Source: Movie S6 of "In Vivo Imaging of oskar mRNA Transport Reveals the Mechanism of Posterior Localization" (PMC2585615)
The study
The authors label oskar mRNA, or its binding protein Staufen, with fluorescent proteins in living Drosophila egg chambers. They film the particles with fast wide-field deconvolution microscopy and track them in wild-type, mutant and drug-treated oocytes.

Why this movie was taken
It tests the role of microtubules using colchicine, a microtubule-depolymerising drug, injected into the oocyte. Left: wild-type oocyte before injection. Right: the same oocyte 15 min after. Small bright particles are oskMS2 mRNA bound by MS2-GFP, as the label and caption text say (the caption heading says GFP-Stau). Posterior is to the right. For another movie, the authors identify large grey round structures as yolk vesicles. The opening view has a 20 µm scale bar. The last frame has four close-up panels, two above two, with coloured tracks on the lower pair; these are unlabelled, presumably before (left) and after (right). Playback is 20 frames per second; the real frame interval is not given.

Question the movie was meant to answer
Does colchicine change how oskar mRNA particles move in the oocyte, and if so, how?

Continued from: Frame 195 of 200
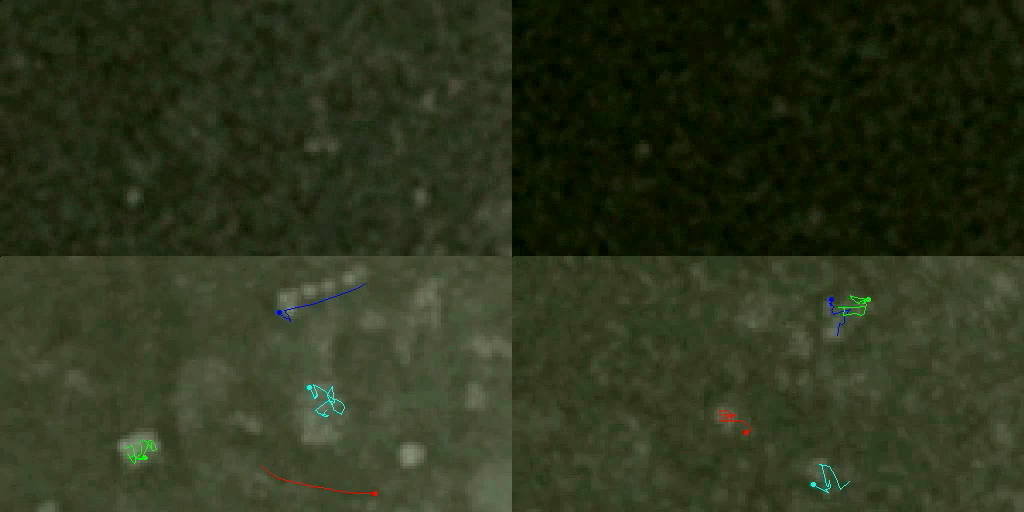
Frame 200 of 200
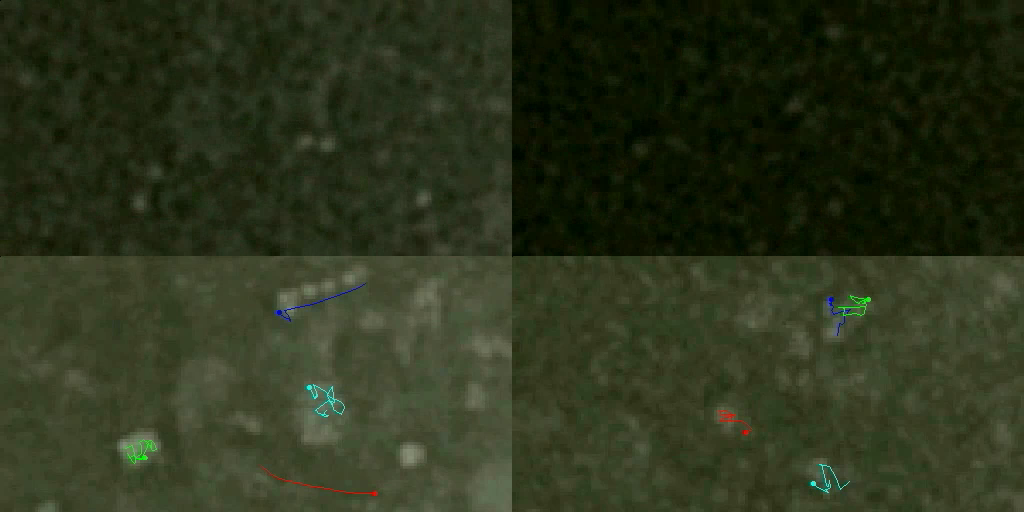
The oocyte's oskar mRNA particles keep jittering locally, and no directed run starts before the movie ends. In the untreated oocyte, one tracked particle shifts about half its image width and stays compact. The close pair of MS2-GFP spots briefly blurs into one bent shape and then separates again, which strengthens the possibility that the central track switched between neighbours. After colchicine, only faint, flickering spots remain, too weak to yield new displacements. The tracks and trail record no longer grow, so their stillness is not arrest of the particles.

Taken together, the movie suggests that colchicine changes how oskar particles move: long, fast runs are lost, while small confined movements and the posterior store persist. The probable reason is that motors lose their microtubule tracks, leaving particles to constrained diffusion or residual cytoskeletal forces. Few treated tracks, fading signal and no solvent-injection control limit the strength of that conclusion here.

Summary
The oocyte stores oskar mRNA at its posterior pole while other oskar particles remain in the cytoplasm. Other work shows that kinesin-1 carries these along microtubules and that actin and Oskar protein help hold arrivals at the cortex. The real interval is unknown, so I give frame numbers and playback times.

In frames 1–60 (0–3 s), the posterior store stays in place before and after colchicine, while overall signal fades, probably by bleaching. Several untreated particles already make directed runs of about 1.5–2.6 µm, some toward the pole (frames 2–18), others away from it or toward the lateral cortex (frames 4–8 and 30–60), often with pauses between. No clear matching run is seen after colchicine. From frame 61, the same recording replays as an apparent accumulating projection. By frames 86–117 (about 4–6 s), untreated particles have left straight or curved trails up to roughly 5 µm long, whereas the treated interior shows almost none. In the close-ups (frames 141–200, about 7–10 s), two untreated particles run about 1.6 and 2 µm in opposite directions by frame 160, while treated ones zigzag or double back within about 1 µm. The replay and close-ups appear to re-show the first recording, so they are not independent repeats. The posterior store was still present when last viewed, before the close-ups.

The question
Yes, colchicine appears to change the movement: long, directed runs are lost, while small, confined movements remain. Single particles followed through frames 2–60 show this best, supported by the trails (frames 86–117) and the tracks (frames 145–200). Motors losing their microtubule tracks is the likely reason, although microtubules are not seen here.

The movie answers the question only partly. There are just four treated tracks, some possibly mislinked. Treated signal fades further (about 70% against 50% before injection over frames 2–60), so faint runs may be missed, and the trails mostly record early, bright positions. One very faint treated particle may creep about 1.4 µm. Without a time interval I cannot give speeds, and no solvent-injection control is shown. The caption of a companion movie, in which UV inactivates the related drug colcemid, reports that Staufen particles regain fast, processive movement, which supports a microtubule effect.

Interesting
1. Untreated particles run both toward and away from the pole (frames 2–60, 117 and 170). This could mean mixed microtubule polarity or opposing motors. I am confident of both directions, though too few runs were followed to measure a bias. In oocyte extracts, oskar runs go toward plus ends about twice as often as toward minus ends (PMC10202831). Imaging oskar with a plus-end marker such as EB1, with kinesin or dynein reduced, would separate these.

2. Posterior mRNA keeps its place after colchicine, including clumps inside the cortex (frames 1–60). Retention may not need intact microtubules over this period, perhaps relying on actin and myosin-V, which other work shows anchors the oskar-binding protein Staufen at the cortex (PMC7112953). Persistence is clear; the mechanism, and whether colchicine caused the inner clumps, are not. Actin disruption with and without colchicine, solvent controls and focal stacks would test both.

3. Treated particles still jitter within small areas (frames 145–200), which could be diffusion confined by yolk and crowding or residual cytoskeletal forces. I am moderately sure, since faint spots add tracking error. Tracking inert beads and mRNA together, with actin disruption or ATP depletion, would help distinguish them.

